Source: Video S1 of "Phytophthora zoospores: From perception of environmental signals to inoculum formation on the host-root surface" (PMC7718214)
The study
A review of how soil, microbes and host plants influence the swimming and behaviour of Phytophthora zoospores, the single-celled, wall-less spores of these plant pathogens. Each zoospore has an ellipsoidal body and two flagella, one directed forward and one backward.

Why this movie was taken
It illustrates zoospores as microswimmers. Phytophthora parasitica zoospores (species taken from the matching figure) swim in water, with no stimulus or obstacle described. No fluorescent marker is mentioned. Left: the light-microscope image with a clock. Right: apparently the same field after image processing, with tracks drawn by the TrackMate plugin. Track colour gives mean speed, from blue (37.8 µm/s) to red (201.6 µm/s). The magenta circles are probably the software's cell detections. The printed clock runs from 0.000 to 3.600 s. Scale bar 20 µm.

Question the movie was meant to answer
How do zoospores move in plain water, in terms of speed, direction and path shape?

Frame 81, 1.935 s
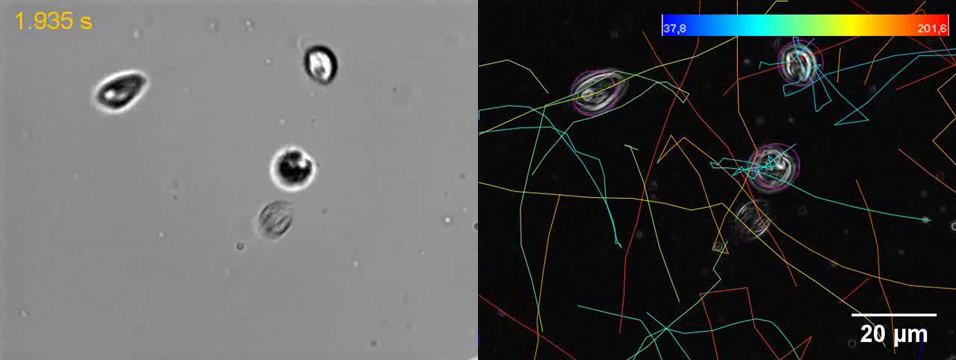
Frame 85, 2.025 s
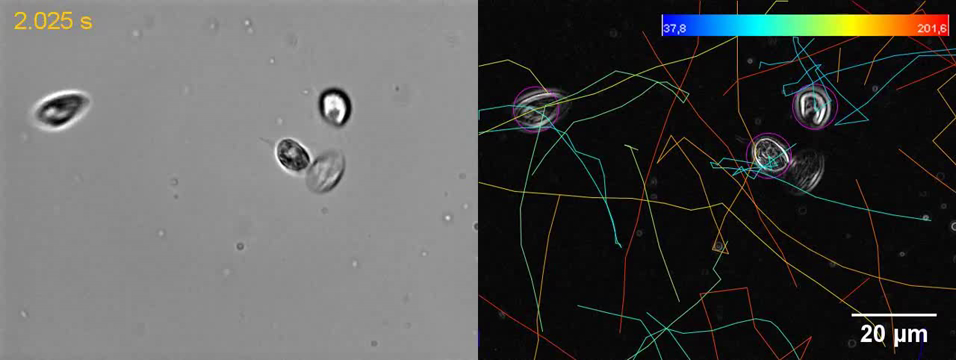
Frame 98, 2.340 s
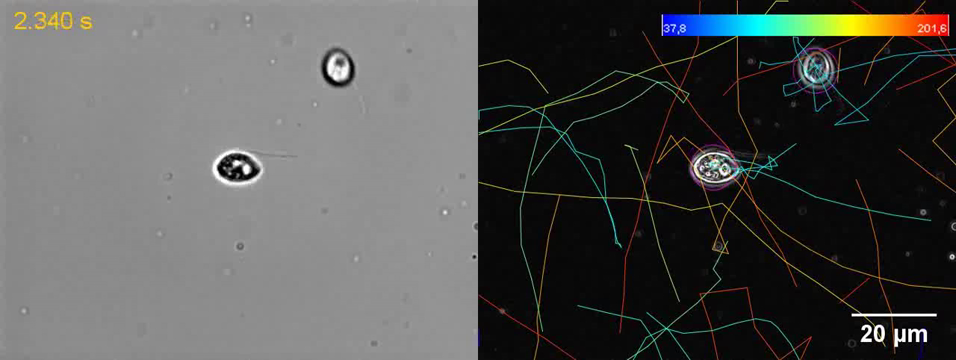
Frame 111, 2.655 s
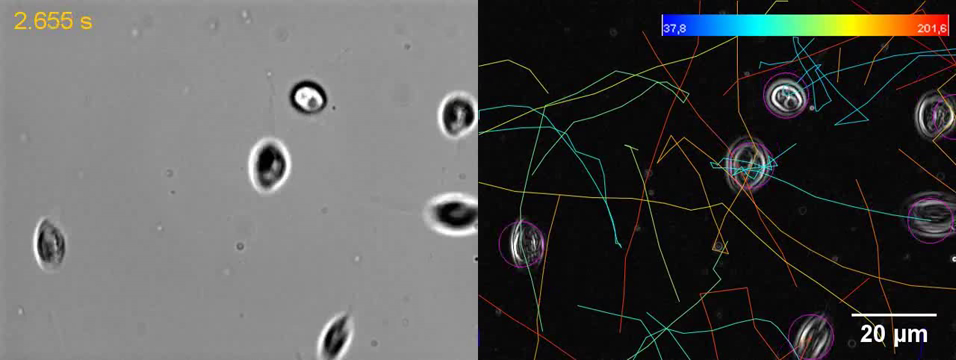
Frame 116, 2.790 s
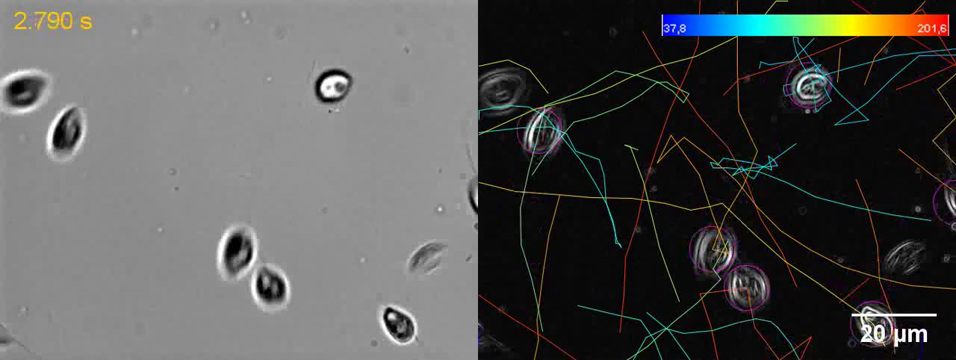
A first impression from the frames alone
Many 'spontaneous' stalls look end-on and could be collisions with an unseen chamber wall. Seen: several abrupt stops coincide with the outline becoming round, then ovoid on a new axis; the middle cell stays sharp at several moments of its stall (1.710, 2.025, 2.250, 2.340 s). Inference: a true vertical swim near 180 µm/s for 0.1 s would move about 18 µm and should defocus the cell strongly, so a stall held in focus is a real stop. A nose-on meeting with the slide or coverslip would produce the same sequence: sudden stop, end-on body, back-and-forth motion, new heading. Other work reports tumbling on hitting surfaces. No obstacle is described, but no chamber depth is given either, so 'plain water' turning may partly be wall response. The U-turn and gentle curves fit this less well.

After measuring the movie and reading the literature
Stalling zoospores look end-on; walls mostly unproven
Swimming spores that slow almost to a stop usually look shortened, as if tipped towards the viewer; one spore may be held at a hidden surface for about a second, but the other stalls fit the turning already described for this species.

Whether a wall causes these stalls cannot be decided from this movie: it needs calibrated depth and a known chamber, and neither exists here. What can be tested is the outline, the focus and the spread of stalls.

The outline claim holds with a limit. The file contains 81 real images at 0.045 s steps, in line with its clock. Slow cells are rounder than running ones, median aspect ratio 1.16 against 1.37, and rounder within 10 of 11 tracks (9 of 10 without a track that mixes two cells). With a stricter speed cut-off it is 7 of 8 and no longer significant.

The claim that stalls are held in focus is mostly wrong for the middle cell. It is round, sharp and nearly still for about 0.05 s, twice; each time the core then darkens and a halo appears within 0.1-0.2 s, so it moves in depth. Two of the four named moments are not end-on.

Nor do the stalls share a level. The lone lower cell and the crowd stall on one side of focus, the upper-right cell on the other. Sixteen events span nearly the whole focus range and do not differ from running cells (p = 0.53). The sample is small, so two walls are not excluded.

One cell, of about 11 that stall, stands apart. The upper-right cell passes through focus, then keeps one focus level for 1.2 s (24 detections) at 10.7 µm length while wandering at least 66 µm. Three of 14 long tracks show steady focus, but the other two are long-bodied level swimmers. If this cell was tilted, something held it. Against that, its heading follows its projected axis, as a short cell gliding level would show; the length reference is only two well-tracked cells; and those swim at full speed at the same level. I give surface pinning about even odds or less.

The other stalls have an ordinary explanation. Overlapping authors filmed P. parasitica in a ~100 µm film without a coverslip: mean stops 0.37 s, mean runs 1.0 s, with anterior-flagellum strokes rotating the body. They avoided coverslips because of surface interactions and suspected the water/air interface in some turns. Tumbling on collision is also cited elsewhere. Surface influence is therefore already suspected in print.

The source figures and stills show nothing more; the legend says 'under no constraints' and the passages read give no depth. Imaging in shallow and deep chambers with calibrated focus would settle it.

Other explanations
1. All or most stalls are wall hits (the reader's reading), about 10%. For: end-on shape; in all 47 bright-core detections (core >30) sharpness stays >=40, as if depth were bounded on that side; both round holds of the middle cell fall where its depth swing reverses. Against: stalls on both sides of focus and at blur levels 27 to 65. Two walls would need a very thin chamber; depth is not stated.

2. Turning only, no surface contact, about 25%. For: published mechanism; two cells at the upper cell's level run at 160-190 µm/s (tracks 37, 39), so the level is open to free swimming. Against: constant level of a shortened, moving cell for 1.2 s.

3. Upper cell simply short: rounding up before encystment, damaged, or a small cell gliding level, about 30% for that cell. For: its heading follows its projected long axis, as level swimming would; it never regains length; only two well-tracked cells (about 12.1 µm) serve as length reference, and briefer bright detections of other cells measure 10.3-14.4 µm. Against: it has a flagellum, and reaches 154 µm/s before leaving.

4. Cell-cell contact in the crowd, about 40% for that group. Against: the lone lower cell is equally round and slow.

5. Air-water interface rather than glass: indistinguishable here.

6. Playback artefact: excluded by the clock.

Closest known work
Nearest: PMC9068220 (eLife 2022, passages opened), same species and overlapping authors. Same: abrupt stops, back-and-forth motion, body rotation, new heading; coverslips avoided because of interactions with their surface; turns near 0 degrees speculated to be failed out-of-plane movement near the water/air interface. Left as new: outline and focus measured stall by stall, and one candidate cell with a long dwell at one level.

PMC11554144 (PLoS Pathogens 2024, passages opened): four other species run and tumble in 0.2 mm sealed chambers; cites Allen & Newhook 1973 (not opened) for tumbling on collision with a surface. No depth map of tumbles in the passages read.

PMC7409359 (2020, passages opened): the laboratory's tracking settings; no surface analysis in the passages read.

PMC4659942 (search abstract only): 2D views miss 3D behaviour.

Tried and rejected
- Repeated or blended frames as the cause of stops: rejected.
- 'Stall held in focus' for the middle cell: rejected; its index swings about 120 units within 0.18 s.
- One shared stall level: rejected.
- Constant focus alone as a sign of a wall: insufficient; 3 of 14 long tracks show it, two of them level swimmers.
- Heading across the body axis, which would have suggested non-axial dragging: not found, heading follows the axis; this fits either a pinned tilted cell or a level short one.
- Stall threshold of 40 µm/s: the roundness effect loses significance (7 of 8, p = 0.11).
- Static specks as marker of the glass: uninformative.
- Absolute depth: not possible, no defocus calibration and bright cores partly saturate.

